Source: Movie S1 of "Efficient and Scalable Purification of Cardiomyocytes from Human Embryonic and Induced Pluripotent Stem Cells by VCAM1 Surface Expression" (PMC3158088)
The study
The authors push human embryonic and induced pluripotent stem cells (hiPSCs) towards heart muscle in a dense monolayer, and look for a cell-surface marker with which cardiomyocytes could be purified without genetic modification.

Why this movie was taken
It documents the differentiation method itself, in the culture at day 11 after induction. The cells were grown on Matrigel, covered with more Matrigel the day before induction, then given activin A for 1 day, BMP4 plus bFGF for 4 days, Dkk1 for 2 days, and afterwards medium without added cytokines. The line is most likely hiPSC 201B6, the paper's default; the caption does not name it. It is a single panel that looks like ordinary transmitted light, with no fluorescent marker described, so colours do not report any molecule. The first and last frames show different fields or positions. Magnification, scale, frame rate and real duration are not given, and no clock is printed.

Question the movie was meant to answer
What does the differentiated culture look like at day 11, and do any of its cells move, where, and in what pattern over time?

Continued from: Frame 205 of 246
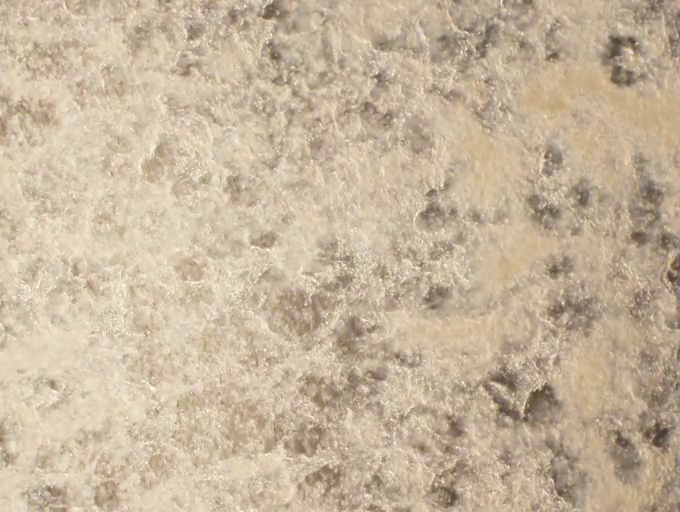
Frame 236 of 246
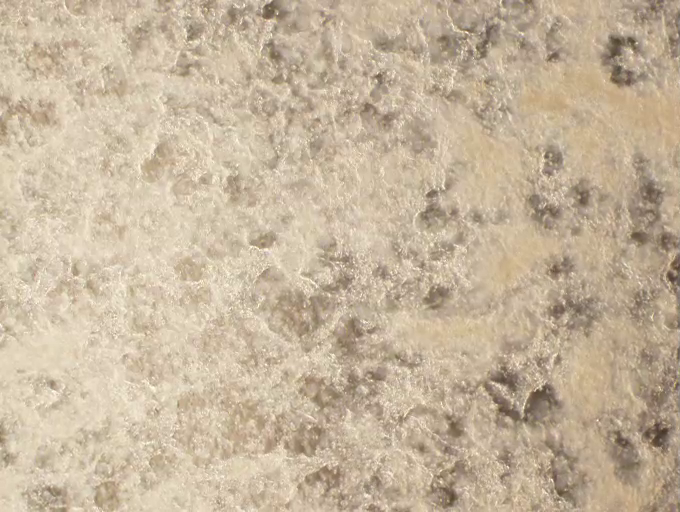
The two rhythms persist and drift against each other. The tissue around the ridge-edged hollow and the broad smooth patch shortens near frames 206, 216 and 227 and starts again by 236. The rough layer around the rounded patch shortens near 206 and 223, with the next stroke beginning as the interval ends. The two regions coincide near 206 and are clearly out of step near 216, when the rough patch rests while the hollow contracts. The rough layer farther from the smooth patches gives a single stroke, near 220.

Fronts in the faster region start below the hollow and run past it through the smooth patches toward the margin, taking several frames. That order suggests conduction through a connected muscle layer. The hollow's rim moves with its base and neighbours at each pass, so it is tissue being pulled and not merely an edge varying in sharpness.

The cells show no visible migration, division or detachment, but those processes usually take minutes to hours, so this says little about them.

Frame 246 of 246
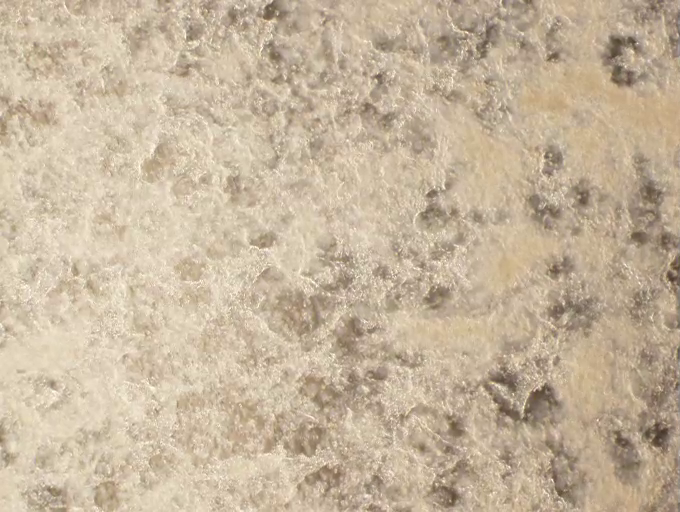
The fourth area ends the movie still beating, and its two rhythms fall back into step. The tissue around the ridge-edged hollow shortens near frame 238, the rough layer around the rounded patch near 239, and the rough layer farther away near 241, so almost the whole field contracts within a few frames. The same coincidence occurred near frames 187–190. Between the two, the hollow region made five cycles and the rough patch three. Such a whole-number relation is what conduction with regularly dropped beats would give, though one repeat cannot exclude chance agreement of two pacemakers.

Across the four areas, the day-11 culture is a dense, patchy layer that beats spontaneously wherever the view rests. Nearly all visible tissue is displaced, by active shortening or by a neighbour's pull. The common interval is about 10 frames, close to the same in every area, and contraction passes across the layer instead of occurring everywhere at once. Such beating points strongly to cardiomyocytes coupled over large distances, but the fraction of muscle cannot be read without a marker. No beats per minute can be given, because the frame rate is unknown. Calcium or voltage imaging would separate conduction block from independent pacemakers.

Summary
The culture is steered through embryo-like signals: activin A, BMP4 and bFGF promote mesoderm, then Dkk1 blocks canonical Wnt signalling. In other work with activin A and BMP4, late Wnt antagonism enhanced heart-muscle formation (PMC2886114). Cardiomyocytes made this way cycle calcium, shorten their sarcomeres and, when coupled by gap junctions, pull neighbours along with each beat.

By day 11 the cells form a dense, patchy layer that beats in all four areas shown. In the first (frames 1–41) and second (about 49–103), each patch shortens and recoils about every 10 frames, and the contraction passes across the field. The third (109–163) keeps this rhythm in most places, but a dense cluster beside a smooth lane contracts strongly only near frames 132 and 153. The fourth (169–246) has two rhythms, about 10 frames around the ridge-edged hollow and about 17 in much of the rough layer. The large movements between areas, near frames 42–49, 104–109 and 164–168, were the dish being moved. Real durations are unknown.

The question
The culture looks like a dense, nearly continuous but uneven layer, with clusters of rounded cells or debris, smooth patches and granular regions. Its cells do move: they contract rhythmically, and nearly the whole visible layer is displaced, though strokes are less than 1% of the field width and the local area change is mostly 2–6%. Some tissue is probably only carried or stretched by its neighbours. The pattern is ordered. In the second area shortening runs from the clusters above the radiating cluster, through the smooth expanse, to the opposite margin, taking about seven of each ten frames. It is regular in the first two areas, with dropped beats or a slower second rhythm in parts of the third and fourth. Rhythmic beating over such distances points strongly to coupled cardiomyocytes, but no marker shows which cells are muscle. Without a frame rate or scale, neither beats per minute nor conduction speed can be given.

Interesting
1. Contraction takes most of a cycle to cross the field, and distant areas share nearly the same interval. A common pacemaker with slow conduction, or re-entrant waves, could explain this; re-entry has been seen in rings of hiPSC cardiomyocytes (PMC7070090). Confidence in the travelling pattern is high, and low for its source. Contraction order need not match electrical order (PMC7511828), so whole-dish voltage mapping would test it.

2. Some patches answer only some beats: about one in two at the dense cluster in the third area, and about three for every five beside the hollow in the fourth (frames 187–241). This suggests intermittent conduction block between regions, but independent pacemakers are possible. Confidence in the different rates is high and in block moderate, since few cycles were seen. Calcium imaging with pacing, and connexin 43 staining, would separate these.

3. Smooth patches and lanes move as much as the clusters or more, and the bright-centred round bodies ride along. The muscle may lie mainly in the flatter sheet, with rounded or dying cells attached above it. Confidence that the bodies are attached is moderate to high; confidence in where the muscle lies is low. Troponin T and viability staining in focus stacks, matched to motion maps, would test this.

